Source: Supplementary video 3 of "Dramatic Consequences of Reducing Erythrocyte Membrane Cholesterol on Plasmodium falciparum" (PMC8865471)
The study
The authors remove cholesterol from the membrane of human red blood cells infected with P. falciparum, using methyl-β-cyclodextrin (MβCD), and follow the parasites and host cells by live fluorescence microscopy, electron microscopy and growth assays.

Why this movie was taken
It covers the ring stage, the early stage inside the red cell. The line is NF54 RhopH2/EXP2. Green is RhopH2-mNeonGreen, a rhoptry protein secreted at invasion that later traffics to the host cell membrane; red is EXP2-mRuby3, marking the parasitophorous vacuolar membrane around the parasite; blue is WGA-Alexa 350 on the red cell membrane. By the general protocol, cells were attached to poly-L-lysine-coated dishes, given 5 mM MβCD for 30 min, washed, then imaged on a Nikon Ti microscope. Single merged panel; 11 frames, 31 s apart, about 5 min in total. Delay between wash and first frame is not stated for this movie; no scale bar or clock is visible in the frames supplied.

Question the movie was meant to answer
How do a ring-stage parasite and its host red cell behave over time after MβCD treatment?

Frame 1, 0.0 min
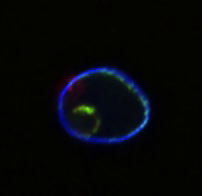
A ring-stage *P. falciparum* is living inside a human red cell, enclosed in a parasitophorous vacuole whose membrane formed, largely from host lipid, during invasion. From other work, EXP2 in that membrane acts both as a nutrient pore and as the channel of the PTEX protein export machinery, while RhopH2, delivered at invasion, sits mainly at the vacuole in rings and later moves to the red cell membrane, where it supports nutrient uptake [PMC8989874]. MβCD extracts cholesterol from the exposed red cell membrane, but in other work it also lowered a cholesterol-dependent signal in the vacuolar and parasite membranes [PMC4058088], so the vacuole here has probably been affected too. The experiment asks whether host and vacuole stay intact and keep the parasite inside.

After treatment, the parasite is still within its host: WGA traces a continuous, smooth, somewhat ovoid red cell membrane, with no visible gap in this plane. The vacuole lies against that membrane, its edge drawn by an arc of RhopH2 and EXP2 with RhopH2 concentrated in a thick crescent. RhopH2 also lines the opposite host membrane in patches, so some has probably already been exported, suggesting a ring that is not newly invaded. A separate, diffuse EXP2 patch straddles the host membrane nearby; it could be out-of-focus vacuolar membrane, a second parasite or displaced material, and one frame cannot decide.

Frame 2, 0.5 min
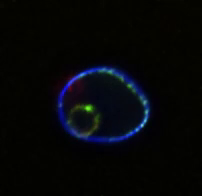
The parasite stays enclosed in its vacuole, which has either changed shape or turned within the host over these 31 s. The open arc of vacuolar membrane now reads as a nearly closed ring carrying both EXP2 and RhopH2, still pressed against the red cell membrane. The RhopH2 crescent has given way to one compact focus on the side facing the host interior.

Ring-stage parasites are known to be deformable, so active shape change by the parasite could round the vacuole and bring more of its membrane into the plane. A small focus shift could do the same, and RhopH2 on the distant host membrane also looks more punctate, so I would not read that as new export in half a minute.

The host outline barely changes and WGA remains continuous, giving no sign of lysis or escape. The separate EXP2 patch holds its place while the vacuole alters, making it less likely to be part of that vacuole, though a second parasite remains unproven.

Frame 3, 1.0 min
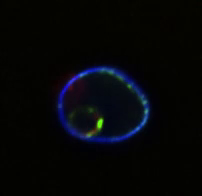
The parasite's vacuole is still changing inside a nearly static host. The dominant RhopH2 accumulation now lies about a quarter of the way around the vacuole, nearer its contact with the red cell membrane, as a brighter, elongated patch. EXP2 is also uneven, strongest between that patch and the contact site, while the rest of the vacuolar membrane has dimmed.

The parasite is probably rolling or changing shape, turning its vacuole and bringing a RhopH2-rich region into the plane. Passive diffusion should spread such a patch rather than leave it this compact. A faint RhopH2 spot remains near the old position, so rigid rotation is not the whole story; two separate accumulations could be trading places in focus.

Several RhopH2 puncta on the distant host membrane keep their positions, which weakens a large focus shift as the explanation, though others have faded. WGA remains continuous, and the separate EXP2 patch has not followed the vacuole.

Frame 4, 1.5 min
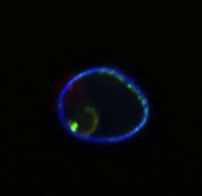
The parasite is still remodelling or rolling its vacuole, and the RhopH2-rich accumulation now sits almost opposite its last position, against the red cell membrane. EXP2 has not made the same trip: it still marks the vacuolar membrane facing the host interior, now as a smooth hooked arc with weaker RhopH2 along it, while the rest of the outline is faint.

This mismatch argues further against simple in-plane rotation. The RhopH2 cluster may be carried past the EXP2-bearing membrane by parasite movement, or the vacuole may be tumbling so that a different cluster enters the plane; 31 s sampling cannot show which path it took. Being beside the host membrane does not show that RhopH2 has been exported into it.

RhopH2 puncta on the distant host membrane largely keep their places, making a large focus shift unlikely. WGA remains continuous and the host's shape is unchanged, so the movement is confined to the parasite compartment, with no sign of escape.

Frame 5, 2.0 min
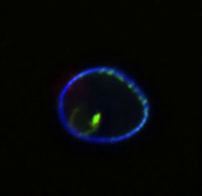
The parasite has reorganised its vacuole again. The compact RhopH2 cluster has left the host membrane and sits on the side facing the host interior, within about 0.5 µm of its place at 1.0 min. If the red cell is about 7 µm across, that is roughly 2 µm in 31 s. This return supports the view that RhopH2 beside the host membrane was not being exported into it.

The cluster's tail runs into a fainter RhopH2/EXP2 arc that now sweeps under the parasite and up along the opposite edge of the vacuole. The arrangement is nearly a mirror image of the last one, which in-plane rotation cannot produce. A vacuole tumbling out of plane could, as could a parasite that changes shape and shifts the cluster along it; two clusters alternating in focus also remain possible.

RhopH2 puncta across the cell hold their places and WGA stays continuous, so the host shows no breach in this plane. Without an untreated cell, the motion cannot be attributed to cholesterol loss.

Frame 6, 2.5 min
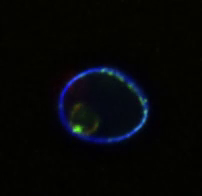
The parasite's vacuole stays docked at the same stretch of host membrane while its contents or surface rearrange: the compact RhopH2 cluster has crossed back to the red cell membrane, roughly 1.7 µm in 31 s if the cell is about 7 µm wide. The EXP2-bearing vacuolar membrane facing the host interior remains where the cluster was, now with little RhopH2, and a second EXP2 arc marks the far side. Together they outline a rounded compartment in nearly the same place as before.

The cluster therefore does not appear fixed to one patch of EXP2-rich membrane. It probably sits in a vacuolar pocket or on the parasite surface and is carried around as the parasite turns or deforms. No bright cluster remains at the old site, which favours one mobile cluster, although two alternating in focus are not excluded. Sampling is too sparse to tell shuttling from continued turning.

RhopH2 along the distant host membrane changes only slightly and WGA remains continuous, so there is still no sign of rupture or escape.

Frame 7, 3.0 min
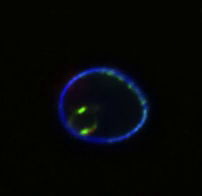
The parasite now shows two compact RhopH2 accumulations at once, on opposite sides of its vacuole: one at the host membrane, the other facing the host interior, about 1.7 µm apart if the red cell is 7 µm wide. This corrects my preference at 2.5 min for one mobile cluster; at least some earlier "crossings" were probably different RhopH2-rich regions entering and leaving the plane.

The two could be separate deposits, one that split, or a RhopH2-rich rim cut twice by the optical section. Ring-stage parasites are known to adopt cup or disc shapes, so a tilting or flexing parasite could produce the last of these. EXP2 is concentrated beside the host-side accumulation and weak elsewhere, so the two proteins remain unevenly distributed. Their slight offset there could also reflect movement between channel exposures.

WGA remains continuous. The host is not quite static: it has narrowed by about 3% since 0.0 min without losing height, through slow shape change or focus drift. The vacuole's restlessness is much faster, inside an apparently sealed cell.

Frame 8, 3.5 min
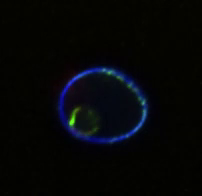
The parasite has turned or flexed again within its vacuole. The two opposed RhopH2 accumulations have been replaced by one continuous band, about 1.4 µm long if the cell is 7 µm wide. The band is thickest at the host membrane and tapers along the vacuole's edge toward the host interior, ending near where the interior-facing deposit was. This fits a RhopH2-rich rim that was cut twice at 3.0 min and now lies partly along the optical plane, as a tilting cup or disc would produce. Two deposits that moved or merged would look similar, so the rim remains a guess.

The rest of the vacuolar membrane is a faint, rounded outline with weak RhopH2 and EXP2, so the compartment persists while its contents redistribute. The strong EXP2 patch has faded from the plane.

RhopH2 puncta on the distant membrane look sharper but hold their places, so a slight focus change may contribute. WGA remains traceable around the host, though dimmer where the vacuole touches it, with no visible breach.

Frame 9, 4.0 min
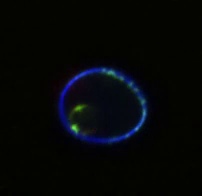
The parasite has turned or flexed once more, and the RhopH2 band has resolved into two accumulations: a compact one against the host membrane and an elongated one on the vacuole's interior-facing shoulder. They lie about 1.7 µm apart if the cell is 7 µm wide, the same spacing as at 3.0 min, although the host-side one now sits about 0.8 µm further along the contact site. A faint arc of RhopH2 and EXP2 still joins them along the side where the band lay.

This return from two deposits to band to two deposits fits a RhopH2-rich rim swinging in and out of the optical section as a cup- or disc-shaped parasite tilts. Two deposits on a flexible surface that approach and separate would also fit. The vacuole's far edge has faded, as tilting would predict, though slight defocus could add to that.

The host-side deposit overlaps WGA, but earlier ones came and went there, so this is not evidence of export. Distant RhopH2 puncta and WGA continuity hold, and the host's slow narrowing, now about 4% since the start, has opened no visible gap, so the parasite still appears contained.

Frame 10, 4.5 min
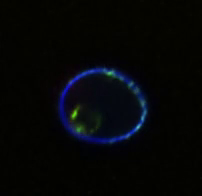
The parasite appears to have rolled partway around inside its vacuole while also tilting or flexing. Both RhopH2 accumulations have shifted in the same sense: the elongated one has slid about 0.6 µm from the interior-facing shoulder toward the nearby host membrane (if the cell is 7 µm wide), and the compact one has moved a shorter way along the contact site. Their spacing falls from about 1.7 to 1.3 µm and the compact deposit dims and blurs, so the motion is not purely an in-plane turn; that deposit is probably leaving the optical section.

The elongated deposit looks slightly richer in EXP2 than the compact one, but the difference is small and some of the EXP2-channel signal follows RhopH2 even on the distant host membrane, so it cannot tell one uneven rim from two deposits. A faint RhopH2/EXP2 arc has reappeared on the side facing the host interior, so its earlier fading was not loss of vacuolar membrane.

On the distant host membrane, one RhopH2 focus has become clearly brighter than its neighbours. It lies too far from the vacuole for direct transfer to be seen, and local clustering or a slight focus change could explain it. WGA remains continuous around a host now about 5% narrower than at the start.

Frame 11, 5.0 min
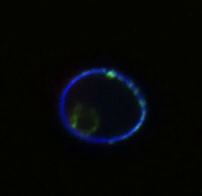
The parasite has turned or flexed so that its RhopH2-rich regions have largely left the optical section, exposing the rounded vacuole itself, about 2 µm across if the host is 7 µm wide. Where the elongated deposit lay, there is now a dim RhopH2/EXP2 band ending in a small focus near the host membrane, and the compact deposit is no longer distinct. EXP2 and RhopH2 weakly trace the interior-facing side, so the compartment has not collapsed. Neither the rim nor the two-deposit model is settled.

The RhopH2 focus on the distant host membrane keeps brightening and bulges slightly inward, while RhopH2 beside it weakens and the average along that stretch stays level. Local clustering would do this. Transfer from the vacuole is unlikely, since it lies more than 4 µm away with no visible intermediate. A focus shift remains possible, because the vacuole dims and the host outline makes its largest step inward, losing nearly 2% of its width in this interval.

Over five minutes, the parasite's compartment keeps changing inside a host that narrows by about 7% yet keeps a continuous WGA outline. At this stage, MβCD treatment has neither visibly expelled nor immobilised the parasite, although later effects and viability remain untested here.

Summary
A ring-stage parasite lives in a red cell inside a vacuole bounded by an EXP2-bearing membrane, which is known to handle nutrient passage and protein export. Throughout, the vacuole stays against the same stretch of host membrane while the pattern within it changes between frames. RhopH2 forms a crescent facing the host interior at 0.0 min, a compact cluster at the host membrane at 1.5 min, the reverse position at 2.0 min, and the host membrane again at 2.5 min. Two deposits appear at 3.0 and 4.0 min, with a continuous band between (3.5 min). By 5.0 min both are dim and the rounded vacuolar outline remains. A parasite that turns, tilts or flexes probably explains this, with some focus change. WGA stays continuous. The red cell becomes rounder and steadily narrower, by about 7% in width and 8% in outlined area, with the largest step at the end; slow shape change or focus drift could cause this.

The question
The movie answers partly. In this treated cell, the ring stays inside its vacuole and the vacuole inside the host for 5 minutes; frames at 0.0, 2.5 and 5.0 min show this best. Exit would be recognisable: in the study's video 2, at a stated 31 s interval, a trophozoite treated with cytochalasin D and then MβCD is suddenly outside its host between two frames, within about 4 min of recording, leaving a closed WGA outline. Here the continuous WGA outline gives no sign of lysis or exit, and the changing RhopH2 pattern (1.5 to 4.0 min) suggests a mobile parasite. One ring-stage cell cannot establish a stage difference. It cannot show whether MβCD altered the movement, because there is no untreated cell here, nor whether cholesterol was removed from either membrane. Responses during treatment or after 5 minutes are missed. WGA continuity in one plane does not exclude small pores, and movement does not establish later growth.

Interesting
RhopH2 and EXP2 redistribute separately around the vacuole, most clearly where EXP2-rich arcs carry little RhopH2 (1.0, 1.5 and 3.0 min). Inside the bright RhopH2 deposits EXP2 cannot be judged, because part of the EXP2-channel signal follows RhopH2 even on distant host membrane. RhopH2 may form deposits on a membrane subdomain or in the vacuolar space, moved by a deformable parasite; in other work, discrete RhopH2 foci persist through the ring stage [PMC8989874]. I am moderately confident of the mismatch, less so of the cause. Fast 3D imaging with a parasite plasma membrane marker, with and without an actin inhibitor, would test it.

RhopH2 on the host side lies mostly opposite the vacuole, just inside WGA, and changes from a patchy line at 0.0 min to distinct puncta at 4.0 min, with one focus that stands out at 4.5 min and is brightest at 5.0 min while its neighbours weaken. It could be membrane-associated clusters, exported structures or a second parasite lacking visible EXP2. The pattern is clear, the identity uncertain. A Maurer's cleft marker, a DNA stain and untreated controls would help.

A diffuse EXP2 patch straddling the host membrane away from the vacuole fades steadily to about a third of its starting signal, whereas EXP2 at the vacuole falls by only about a quarter. Bleaching alone should dim both alike, so defocus or movement out of the plane probably contributes; an out-of-focus second parasite or material outside the cell is possible. Z-stacks and bleaching controls would separate these.

